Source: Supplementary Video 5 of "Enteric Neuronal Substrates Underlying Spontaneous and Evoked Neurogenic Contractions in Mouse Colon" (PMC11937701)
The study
The authors image calcium in enteric neurons of unparalysed mouse colon ex vivo while tracking tissue movement, to relate neuronal activity to spontaneous and stimulated motor activity.

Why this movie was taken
It tests brush stimulation of the distal (anal) mucosa, in the same neurons filmed in Videos 3 and 4. The middle colon of a ChAT-GCaMP6f mouse is split open and pinned mucosa-side down, oral end to the left and anal end to the right. Cholinergic neurons express the calcium sensor GCaMP6f (greyscale, brighter when calcium rises). Single widefield view, 20x lens. Recordings in the study were 2 min at 20 frames per second, with five brush strokes over 5 s starting at 30 s; the file has fewer frames, and no clock or scale bar is shown. The caption does not mention motion stabilisation. The blue outline and yellow strip are not explained.

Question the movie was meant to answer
How do the tissue and the calcium signal of its cholinergic neurons behave before, during and after brushing of the distal mucosa, and do individual cells differ?

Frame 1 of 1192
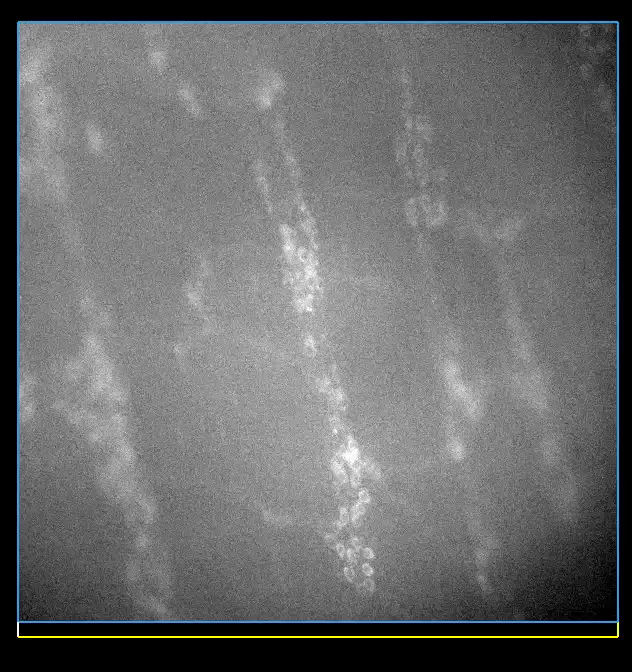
The cells in view are cholinergic neurons of the myenteric plexus, the network between the colon's circular and longitudinal muscle that runs motility. Their bodies are packed into long ganglia lying across the oral-anal axis, roughly along the circular muscle, with faint strands, probably nerve fibre bundles, bridging the gaps. These neurons probably include sensory neurons, interneurons and excitatory motor neurons, which the reporter cannot tell apart; inhibitory motor neurons, largely nitrergic, should be mostly unseen.

In other work, stroking the mucosa excites intrinsic sensory endings, partly through serotonin from enterochromaffin cells. Ascending interneurons then carry the signal orally to motor neurons, which release acetylcholine and contract the muscle. Brushing the anal side probes that ascending route, and because the muscle is not paralysed, any contraction should drag the ganglia with it.

The preparation should now be in its pre-stimulus period. In the central ganglion many neurons appear as rings, because GCaMP6f fills the cytoplasm and spares the nucleus. Some clusters are brighter than others, but one frame cannot separate higher calcium from more sensor, overlapping cells or better focus. The flanking ganglia are blurred, probably lying at other depths, so their dimness does not mean silence.

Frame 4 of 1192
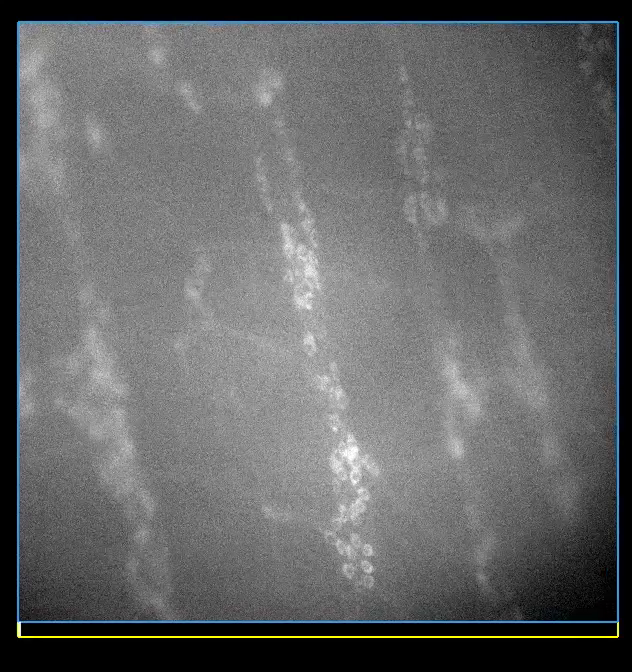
The cholinergic neurons appear to be at baseline: over these few frames, probably a fraction of a second, no cell body in the central ganglion clearly flashes or fades against its neighbours. The bright clusters are the same ones as before. That stability fits resting calcium and uneven sensor content better than a burst of firing, though so short a window cannot rule out slow or sparse activity.

The tissue slides by only a fraction of a cell width along the ganglia, without obvious local shortening, so this could be slight muscle tone or passive drift and is not evidence of a contraction.

The strand joining the small oral-side cluster to the central ganglion becomes easier to trace. A small focus change or less image noise explains that more readily than calcium entering its axons. Its course supports the earlier guess of a nerve fibre bundle between ganglia, the kind of path interneurons use to carry signals along the gut.

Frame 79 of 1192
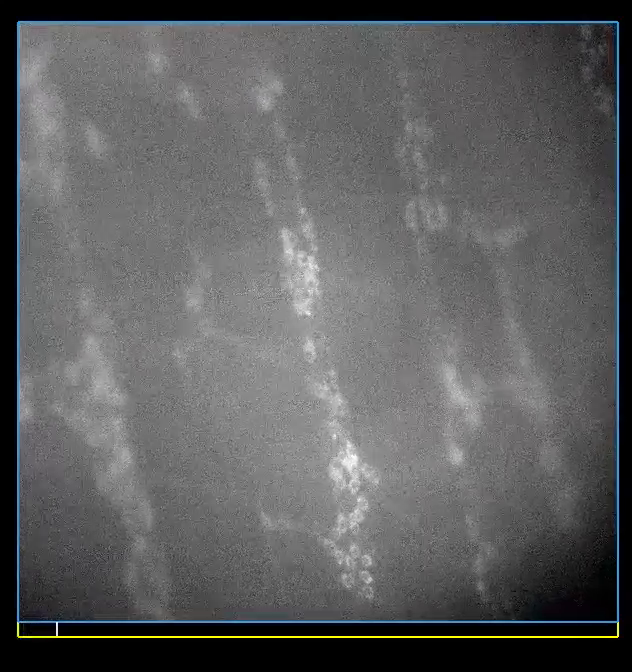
The muscle seems to be moving in a slow rhythm while its cholinergic neurons stay near baseline. The ganglia slide along their long axis, swing back to about where they began, then slide the same way again. The oral-side ganglion swings furthest, by about a cell width, the central one about half as far, and the central ganglion lengthens and shortens by 1 to 2% as it moves. If the file spans the full 2 minutes, each swing takes about 4 to 5 seconds and this is still before brushing. Unequal travel and the small length changes point to muscle deforming more than to drift or bath movement of the whole tissue, which weakens my earlier suggestion of passive drift. The pace suits the shallow ripples known in mouse colon, where interstitial cells of Cajal at the submucosal border fire about 15 times a minute and pace neighbouring muscle (PMC7806270).

No neuron in the central ganglion shows a clear flash of its own, and the same clusters remain brightest, so there is no visible somatic burst to drive this motion. Weak or sparse firing, and neurons outside the view, could still contribute. The fine strands between ganglia sharpen and blur as the tissue shifts, which suggests small changes in depth more than calcium in their axons.

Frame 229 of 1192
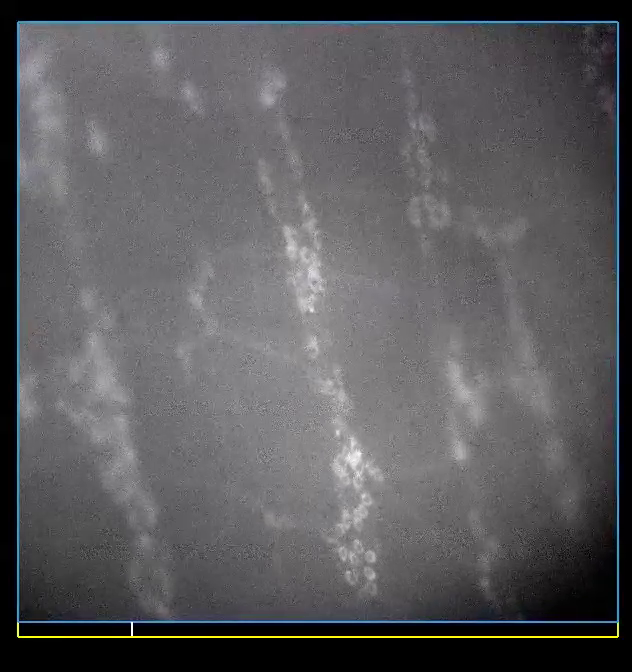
The muscle keeps up its slow rhythm while the cholinergic neurons stay near baseline, so motion and visible somatic activity remain uncoupled. The ganglia slide back and forth along their long axis, by up to about a cell width, roughly three times. If the file spans 2 minutes, that is again one swing about every 5 s, all before brushing. The regularity strengthens the case for shallow myogenic ripples, though bath or mechanical movement is still possible. By the end the plexus also sits slightly further anally, perhaps from small changes in longitudinal tone or slow drift.

No cell body in the central ganglion flashes and decays on its own. A few rings near one end look brighter or more filled, while the nearby oral-side strand fades and neurons in an anal-side ganglion become crisper. Such mixed changes fit tissue tilting through focus better than calcium entry. This gives a moving but quiet baseline: a response to brushing will need to stand out from position and focus changes.

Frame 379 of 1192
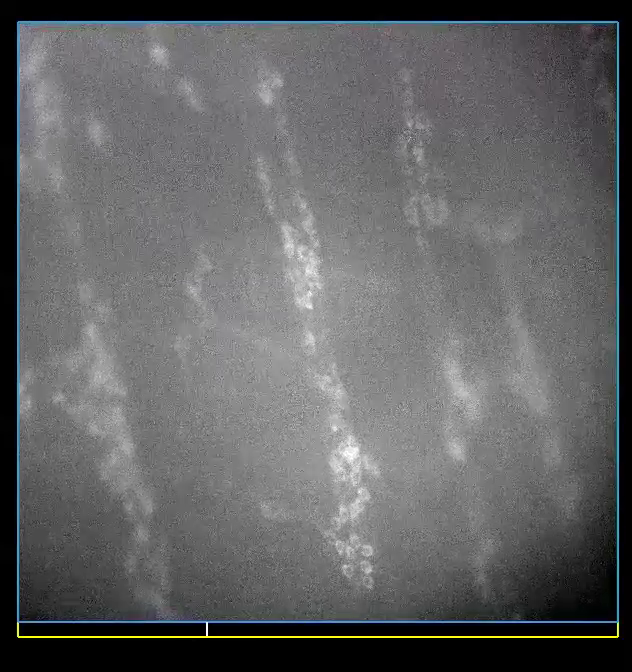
The brushing probably falls within this interval, yet the cholinergic neurons show no clear collective response. If the file spans 2 minutes, the strokes run from roughly frame 298 to 348, but nothing in view marks the stimulus. The absence is informative: when the oral mucosa was brushed in another recording of these ganglia, more than a dozen cells lit up at the matching time. Here the main exception is one anal-side neuron that turns from a faint ring into a brighter spot from about 36 s and stays so, while its neighbours change little. That fits a lone calcium rise just after the strokes, although focus may add to it.

The muscle carries on its slow swing at the same pace and size, roughly every 4.5 s, straight through the expected strokes, and gives no obvious contraction. The plexus ends less than half a cell width further orally. Either the ascending drive is weak here, or its motor effect is delayed or elsewhere.

Haze between ganglia rises mainly from about 32 s, during the expected strokes, and nearly levels off by about 36 to 38 s. Calcium in defocused fibres or other layers is plausible, but the rise is broad, so illumination or focus could also explain it.

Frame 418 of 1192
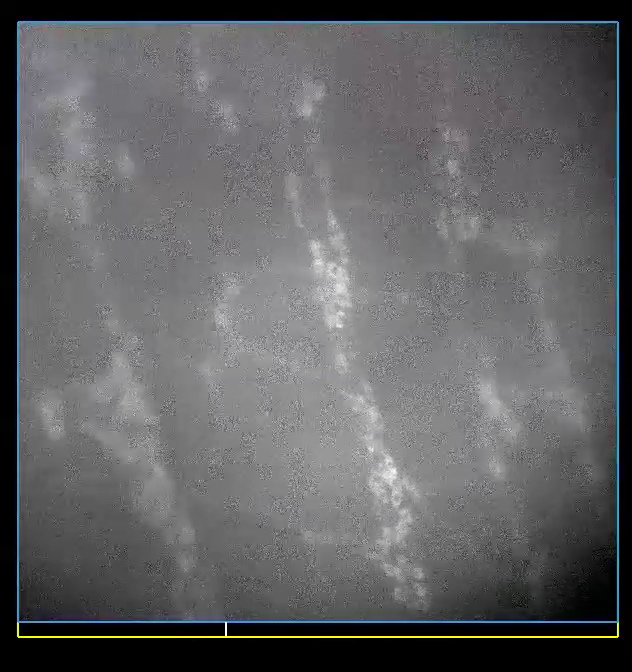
The muscle now makes its first large movement, starting several seconds after the brushing probably ended (about 40 to 41 s if the file spans 2 minutes). The ganglia make only their usual swing over the first half of the interval, then slide two to three cell widths anally, accelerating toward the end, with a smaller shift along their length. This exceeds the earlier ripples and differs in direction. The slide is also uneven, with parts of the central ganglion travelling farther than others, which suggests tissue deformation as well as bulk sliding, but the ganglion has not shortened. Muscle shortening anal to the field, probably including longitudinal muscle, is a likely cause. In another recording from this study, the authors link a similar anal slide to longitudinal muscle activity that precedes circular muscle and neuronal transients. When the oral mucosa was brushed in this same field, the first slide went orally instead, so pull toward the brushed end fits an evoked response, though a coincident spontaneous one is possible.

The cholinergic cell bodies show no distinct burst before the slide; the lone anal-side neuron that brightened earlier merely stays bright. Fibre strands on both sides of the central ganglion become easier to trace just beforehand, which could be axonal calcium but equally a focus change. During the slide the neurons look more filled, but motion blur could hide their nuclei, so this cannot be read as calcium entry.

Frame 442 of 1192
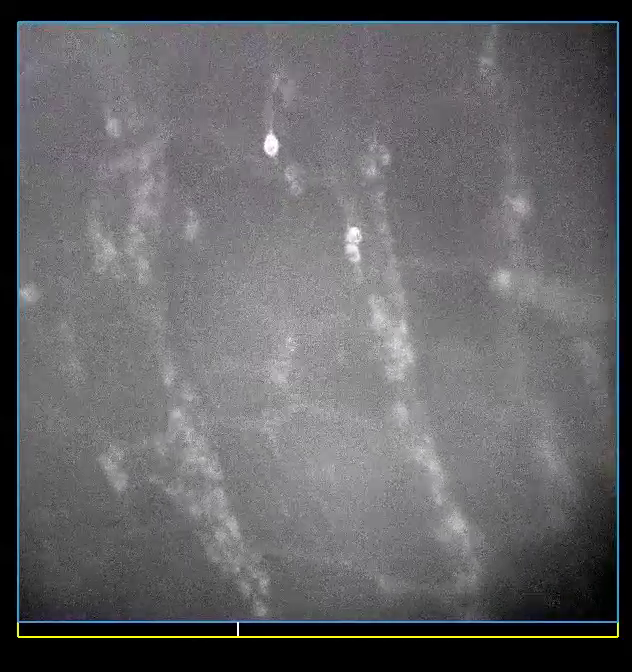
A few cholinergic neurons now fire while the tissue is still sliding, the first strong cell-specific activity in the movie. One cell body in the small oral-side cluster brightens first, at about 42.5 s if the file spans 2 minutes, followed by two touching neurons in the side branch of the central ganglion, then one at a strand junction in the anal-side ganglion. This sequence takes about 1.5 s. The signals build and persist, as expected from repeated spikes. These cells flare far above neighbours that move with them, which focus cannot easily explain, while most of the central ganglion stays unlit and softens slightly.

The tissue moves roughly four cell widths anally and a similar distance along the ganglia. It travels mostly as a block until the last half second or so, when the central ganglion begins to shorten along the circular muscle, by about 3%. Firing therefore follows the start of the slide but leads the local circular shortening by about a second. These cells did not visibly start the slide, yet some could be motor neurons or interneurons driving the circular contraction, recruited by a circuit already active elsewhere. Others may be excited by stretch: in mouse colon, about 15% of myenteric neurons respond to deformation of their ganglion (PMC3388088).

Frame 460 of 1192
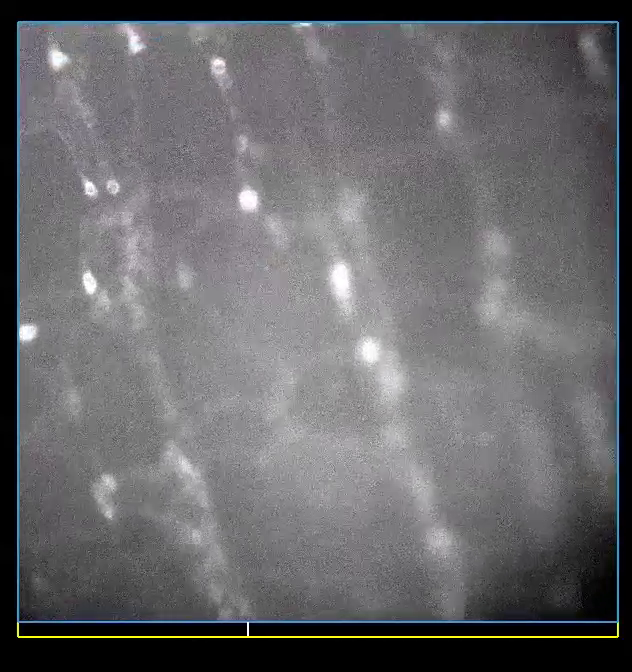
More cholinergic neurons join in across several ganglia while the tissue shortens clearly along the circular muscle. A neuron at the oral edge and one about five cell widths along the central ganglion from the active pair brighten early, within about half a second if the file spans 2 minutes. A few neurons in the oral-side ganglion follow, with others entering the field already bright. The first cell and the pair stay lit throughout, which suggests continued spiking.

The tissue stops sliding anally and shifts about a cell width orally. Neurons at one end of the ganglia travel farther along the ganglion axis than those at the other, bringing them roughly 7% closer. This is local circular contraction rather than block-like sliding, although tilt may contribute. It follows the first firing, so some active cells may be excitatory motor neurons or the interneurons driving them, but stretch-activated firing remains possible.

Oral-side ganglia sharpen, then central and anal ones blur, so the softer rings and swollen-looking bright cells there partly reflect defocus.

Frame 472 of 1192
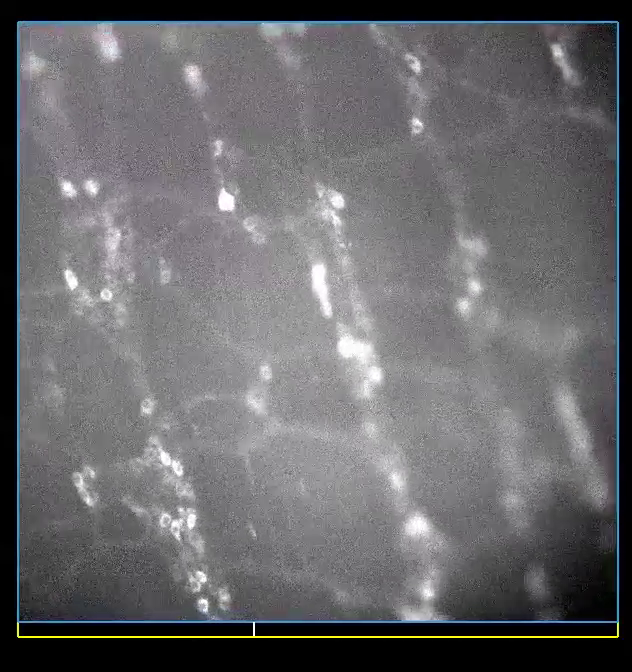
A second, much broader wave of cholinergic firing begins while the muscle keeps shortening. Through the middle and end of the interval (about 46.8 to 47.5 s if the file spans 2 minutes), many neurons brighten together: several in the oral-side ganglion, more in the middle of the central ganglion, and the group at its far end, away from the side branch. Some of this is focus, because oral-side rings also sharpen, but the far-end group brightens while still blurred, which defocus would not produce. Calcium entry in many cells is therefore the better reading. Near the bright cell further along from the side-branch pair, a touching neighbour flares sharply in the last 0.4 s or so. The early-firing neuron and the pair stay bright, as expected from sustained spiking.

The tissue moves one to two cell widths orally. The two ends of the central ganglion converge by a further 3% or so, and anal-side ganglia travel slightly farther orally than oral-side ones, so a little longitudinal shortening may be added, though tilt could contribute. Recruitment during shortening fits neurons reinforcing the contraction, or mechanosensitive cells responding to it.

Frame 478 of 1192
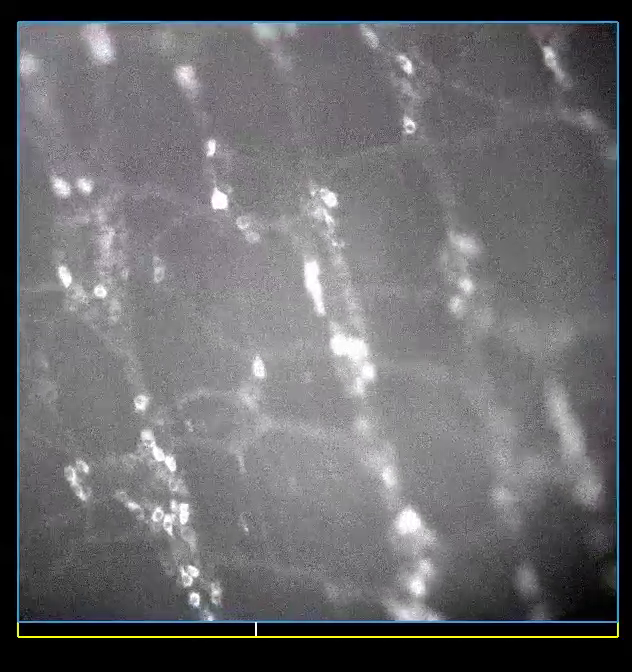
The cholinergic network keeps recruiting neurons and approaches its brightest, as the muscle goes on shortening. The far end of the central ganglion and several oral-side neurons climb further within about half a second, if the file spans 2 minutes, and the far-end group brightens while still blurred, so focus is a poor explanation. In the small strand-junction cluster between the oral-side and central ganglia, one neuron turns from dim to brightly filled while its immediate neighbour softens, again favouring a calcium rise from spiking. A neuron next to the first-firing cell brightens too, and the earlier active cells stay bright. The wave is broad but still staggered, with cells joining at different times rather than in one synchronous volley.

The tissue slides nearly a full cell width orally, and the ganglion ends converge by only 1 to 2%, so shortening continues more gently. These later cells fire well after contraction began: they cannot have started it, but could help sustain it or be responding to the deformation.

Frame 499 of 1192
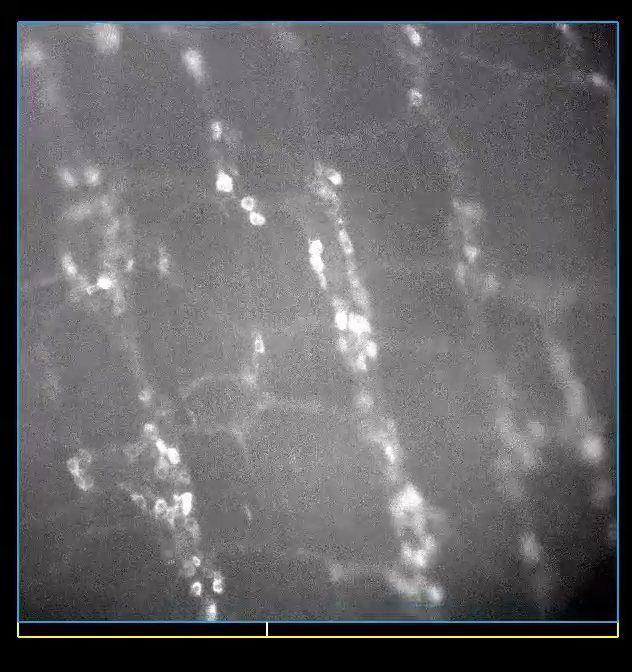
The cholinergic network passes its peak of visible firing while the circular muscle's local shortening gives way to shear. The oral-side ganglion and the far end of the central ganglion are at their brightest in the first half of the interval and begin to dim toward its end, though the far end becomes sharper, so their calcium is probably falling. Cells no longer change together. Two neurons beside the persistently bright cell in the small oral-side cluster brighten late, one in the oral-side ganglion fills in while a bright neighbour fades, and the elongated bright group in the central ganglion's side branch resolves into separate, less filled cells. Staggered onset and offset in different neurons would explain this, with focus contributing.

Anal-side ganglia travel about two cell widths along the circular axis, the oral-side ganglion only about half a cell. The ganglion ends hardly converge, so stronger contraction anal to the field, or unequal relaxation, is more likely than uniform local shortening. Movement comes in steps, slowing midway before a quicker slide in the last 0.4 s or so (if the file spans 2 minutes), and the oral drift briefly reverses.

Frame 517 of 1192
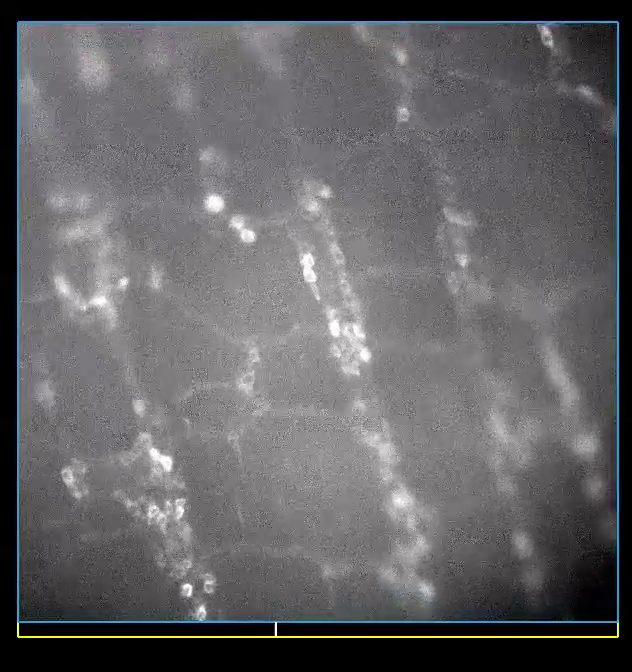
The circular muscle shortens locally again, while firing wanes across much of the cholinergic network. The ganglia first rebound about half a cell width along their axis, then reverse. Neurons at the end nearest the small cluster move inward more than a cell width while those at the far end barely move, so the plexus shortens by roughly 4%. Everything also drifts about half a cell orally. The shear noted before was therefore an interlude, not the end of contraction.

Neurons at the far end of the central ganglion fade early, and several in its middle dim over about 0.5 s (if the file spans 2 minutes) and resolve into rings. Because they sharpen as they dim, falling calcium is likelier than defocus, as expected when spiking slows. A neighbour, the side-branch pair and some oral-side neurons stay brighter, so decline is uneven. Firing and shortening thus partly separate: muscle force may outlast neuronal firing, or other neurons sustain it.

In the small cluster the two rings now fill in as they blur, which is probably focus rather than recruitment.

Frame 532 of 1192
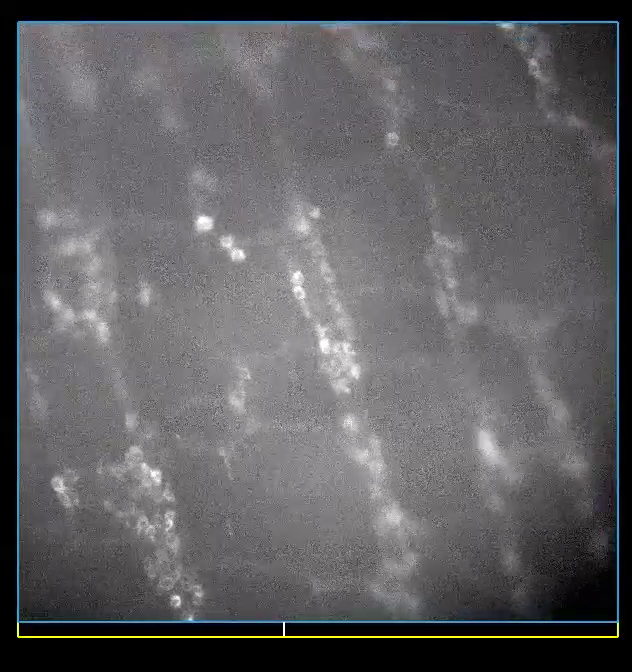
The circular muscle goes on shortening while much of the visible cholinergic firing winds down. The ganglia first drift slowly orally, then in the last 0.7 s or so (if the file spans 2 minutes) speed up along their own axis. Neurons at the end that moved inward before travel one to one and a half cell widths, those at the opposite end somewhat less, a further convergence of only 1 to 2%. This second push is thus mostly sliding, with a little local shortening. That some shortening continues without a matching rise in visible firing supports force that outlasts spiking, or drive from unseen neurons.

In the oral-side ganglia one neuron dims abruptly midway and others fade; the central side-branch pair also dims but resolves into two rounder bodies, so falling calcium is likely there. Fading of the bridging strands is probably defocus. Decline is not universal: the bright cell in the small cluster stays lit, and a blurred spot in an anal-side ganglion brightens late while neighbours fade, possibly a newly recruited neuron.

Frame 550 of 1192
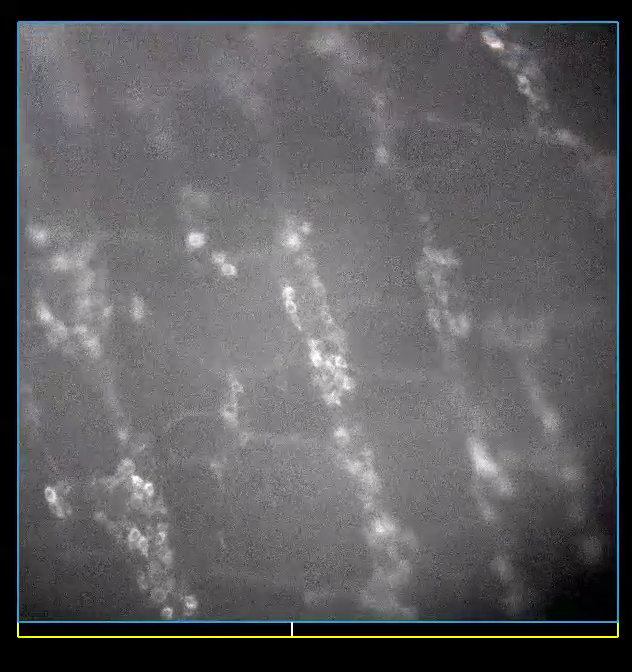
The circular muscle's shortening within the view has nearly stopped, while visible cholinergic firing keeps falling. The ganglia slide steadily about one cell width along their axis as an almost rigid block, their ends converging by only about 1%. Drift of about half a cell orally is added mainly in the second half. The pull therefore probably comes from muscle outside the field, perhaps with slight longitudinal shortening.

In the central side branch, the active pair dims and shows ring outlines, so calcium is likely returning toward baseline. The persistently bright cell in the small cluster and its two neighbours also fade, but the bright cell softens too, so defocus may contribute. No neuron clearly starts firing; the bright one at the anal-side edge is carried into view.

Bridging strands and oral-side rings sharpen, probably through focus. The anal-side spot I called possibly recruited persists but resolves into an elongated shape without brightening further, so focus or overlapping cells may explain part of its rise.

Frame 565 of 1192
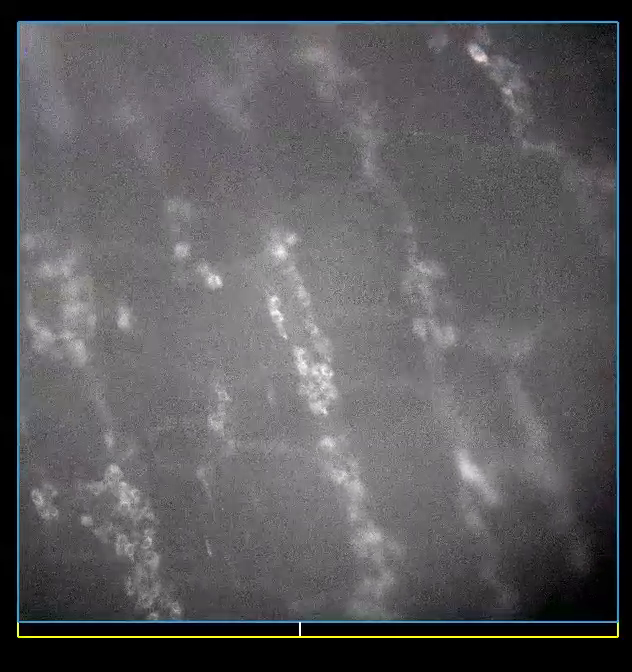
The visible cholinergic neurons keep returning toward rest while the tissue is carried along with little further shortening. Over about 1.5 s, if the file spans 2 minutes, the plexus moves about one cell width orally and slightly less along the ganglia, continuing the previous slide. The ends converge by only about 1%, and oral-side ganglia lag somewhat along the circular axis. Stronger oral drift suggests longitudinal muscle pull or relaxation elsewhere now adds to circular tension from outside the view.

In the oral-side ganglion, a pair of bright neurons fades within the first quarter second or so and ends no brighter than its neighbours. The oral-edge neuron also dims yet still resolves as a ring, so falling calcium is likely. The long-lasting bright cell in the small cluster declines gradually while blurring, leaving defocus as a partial explanation. The neuron at the anal-side edge stays bright, so decline is not uniform. No new firing is evident, and the bridging strands' changes look focal.

